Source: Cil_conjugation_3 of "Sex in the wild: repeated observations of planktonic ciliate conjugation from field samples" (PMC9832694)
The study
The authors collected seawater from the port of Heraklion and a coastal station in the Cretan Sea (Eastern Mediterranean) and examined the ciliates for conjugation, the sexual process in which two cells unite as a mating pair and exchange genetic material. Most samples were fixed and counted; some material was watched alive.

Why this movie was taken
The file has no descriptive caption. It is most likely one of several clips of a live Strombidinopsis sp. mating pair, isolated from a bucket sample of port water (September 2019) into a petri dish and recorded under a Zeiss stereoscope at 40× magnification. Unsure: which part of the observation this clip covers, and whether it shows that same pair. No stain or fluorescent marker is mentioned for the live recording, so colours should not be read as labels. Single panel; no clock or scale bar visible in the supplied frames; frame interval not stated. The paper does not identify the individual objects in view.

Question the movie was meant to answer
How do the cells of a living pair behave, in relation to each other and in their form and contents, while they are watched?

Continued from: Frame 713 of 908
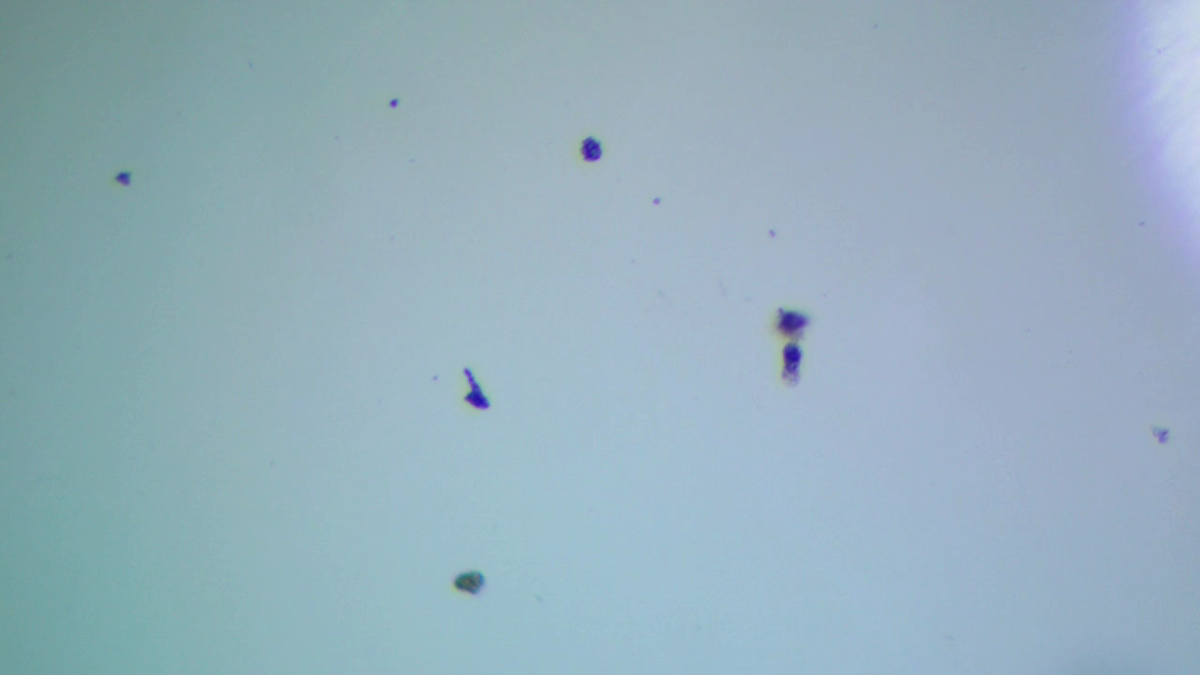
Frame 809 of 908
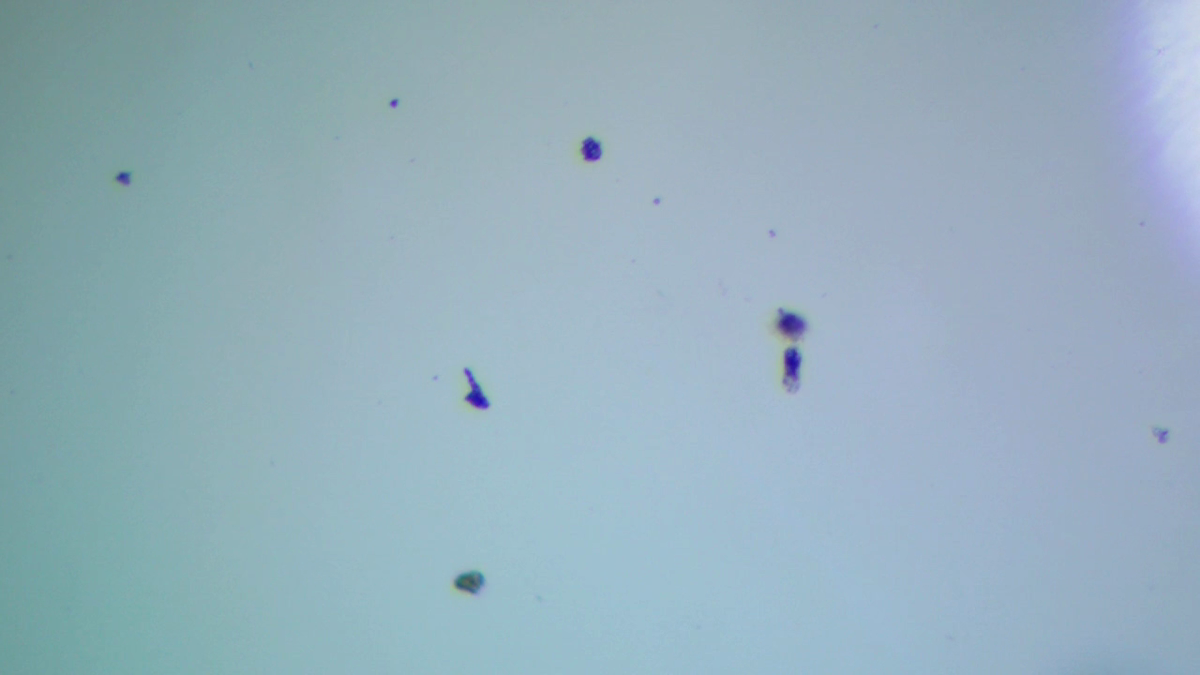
The longer member keeps pulling away from the compact one, and the gap between them reaches its widest so far. The compact member hardly changes its distance from the small point; it is the longer member, and most of all its rounded tip, that travels outward, mostly in the second half of the interval. The two dense centres are now about 40% farther apart than before this slow stretching began. The tip is therefore not stuck to the dish, and the compact member's side is where the pair is held. Cilia on the longer member may be pulling against that hold, though a current could do the same.

The compact member wavers between wedge-like and rounder outlines and ends round, as before, favouring rocking over a lasting contraction. The longer member looks slimmer, its dense contents stretch out and lose their two-lobed look, and dark specks now lie within its formerly clear end. Rolling and flattening into view could do much of this, but contents spreading toward the tip is a real alternative.

The fuzzy material at the junction has thinned to a faint haze, so the physical link is harder to see. A stretched link would look like this; loosening cannot be excluded. The end of the longer member remains enclosed.

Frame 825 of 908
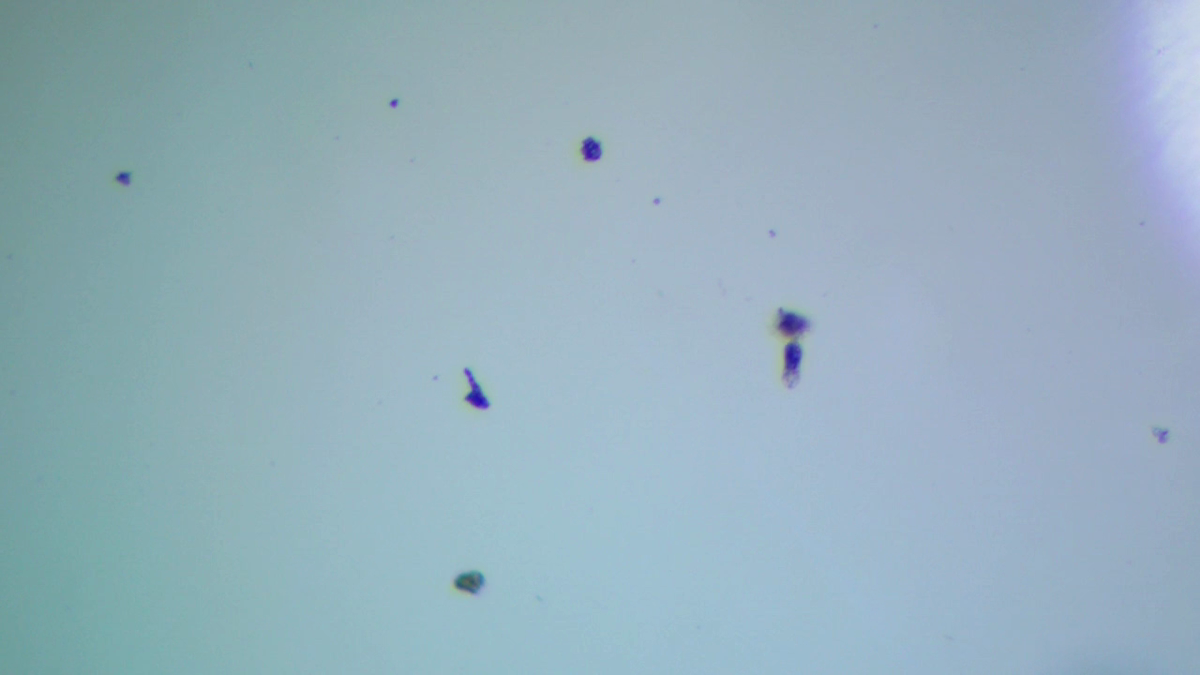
The longer member snaps back toward the compact one, undoing much of its slow pull within about a dozen frames and making the loosening I raised less likely. The compact member turns first, spreading from round to a lopsided wedge early in the interval. The longer member then moves steadily toward it and the pale gap shrinks; the compact member moves only slightly to meet it, while the small point stays put, as a tether would.

The longer member approaches without obvious shortening, its tip and dense contents travelling together, so its own contraction is not needed. A stretched, flexible junction that recoils or folds as the compact member turns fits well, as would a sudden drop in outward ciliary thrust. Fuzzy, translucent material again spans the gap, consistent with a persistent link, but membranelles and any cytoplasmic bridge remain unresolved.

The longer member's dense contents look more compact and its pale end narrower, still holding a few specks. A slight roll could produce this, so internal flow is not shown. The end remains enclosed, with no visible leakage.

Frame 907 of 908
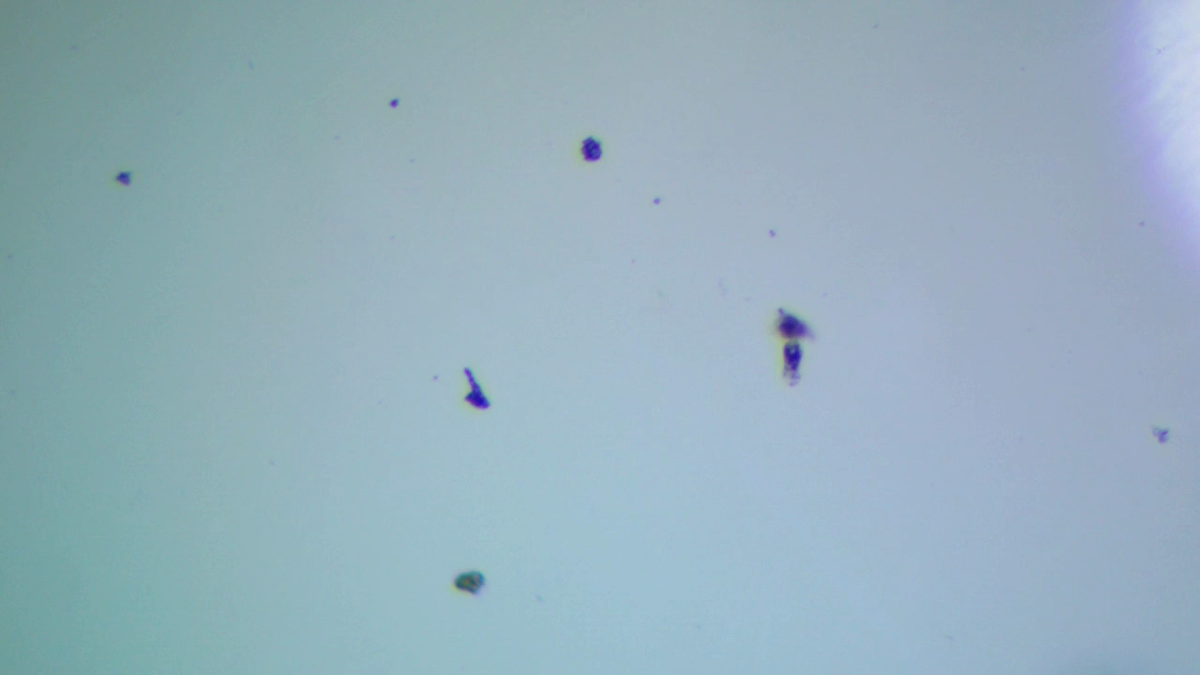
The likely pair stays joined to the end, and the longer member takes up rhythmic strokes again, now about one every 26 frames, while settling closer to its partner. The compact member no longer moves in time with it, so the strokes are now taken up at the junction. The compact member's tapering flank wavers, then swings toward its partner late in the interval, making a slanted wedge. Its body pulls off the small point, which stays put on a thin link, as a tether would. The two dense masses now nearly meet, but overlap in projection could explain this without tighter fusion.

The longer member's dense middle becomes mottled, with bright spots again. They have come and gone with changes of view, so a vacuole seen only from some angles and simple refraction both remain possible. Dark specks persist in its once-clear end, which looks slightly shorter, but no material visibly escapes.

Across the movie, rhythmic pulling and reversible turning fit a living, tethered pair driven by unresolved cilia, though currents may contribute. The longer member's clear end has grown shorter and more speckled, the one change that has not reversed. The partners never clearly separate here, and nuclear exchange remains untested.

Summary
The system is probably a *Strombidinopsis* mating pair. In ciliates generally, partners stay attached for hours while exchanging haploid nuclei, so their junction must withstand the pull of two sets of cilia.

Here a compact, dense member stays beside a longer one with a pale, rounded end. The pair never swims away but pulls rhythmically along its own length, about once every 20 frames until about 270, then more slowly and irregularly until about 600. The longer member moves as a unit, without shortening at each stroke, and a small point on the compact member's far side stays fixed. The compact member also turns repeatedly on the junction: block-like by frame 115, diamond-like by 245, triangular by 389, and a wedge at 617 and 907.

From about 620 the strokes fade and the longer member draws slowly away, until the dense centres lie about 40% farther apart near 809. It then snaps back by 825, and strokes resume about every 26 frames. Cilia pulling against a tether would explain this, though they are unresolved and currents may contribute. No separation or leakage is visible.

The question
The movie answers partly. The likely partners pull together at first, then move more independently (after 527), and their spacing widens and narrows without a clear break (713, 809, 825). The compact member's outline changes reversibly, probably because a cone-shaped cell is seen from changing angles. The longer member's contents shift in appearance (245, 389, 713, 907); most of this cannot be told from a change of view, but its clear end becomes shorter and more speckled and does not recover.

Neighbouring clips of the same dish help. In an earlier one (Cil_conjugation_1) both members extend as cones joined by their broad ends. In the later one (Cil_conjugation_4) the compact member breaks free and swims out of view, leaving the longer member, pale material and the small point behind. So the compact member was a living, motile cell, and this clip probably records strain before a separation.

The movie does not resolve a cytoplasmic bridge, nuclei or cilia, so it cannot show genetic exchange, or even prove that the cells are conjugating. Without a frame interval, the speed of the motion is unknown.

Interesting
1. The pair seems tethered: the small point stays fixed from start to end while the body strokes, turns and pulls away on a thin link (115, 617, 907), and it remains after the compact member leaves in the later clip. It could be debris, mucus or residue stuck to the dish. I am fairly confident of a tether, but not of its nature. High-magnification imaging and gently freeing the pair would test this.

2. The rhythm is regular, fades as the pair stretches, and returns after the recoil. Ciliary thrust against an elastic hold could produce it; repeated contraction of the longer member is unlikely because its tip and contents move together. My confidence in the rhythm is high, in its cause low. Fast imaging of the cilia, with the timing recorded, would test this.

3. The junction may be flexible and stretchable: its material thins as the gap widens by 809 and thickens again by 825. This could keep partners joined under strain, or could be the link beginning to fail. My confidence is moderate. Fast three-dimensional imaging with a membrane dye, plus electron microscopy, could reveal the link and any cytoplasmic bridge.

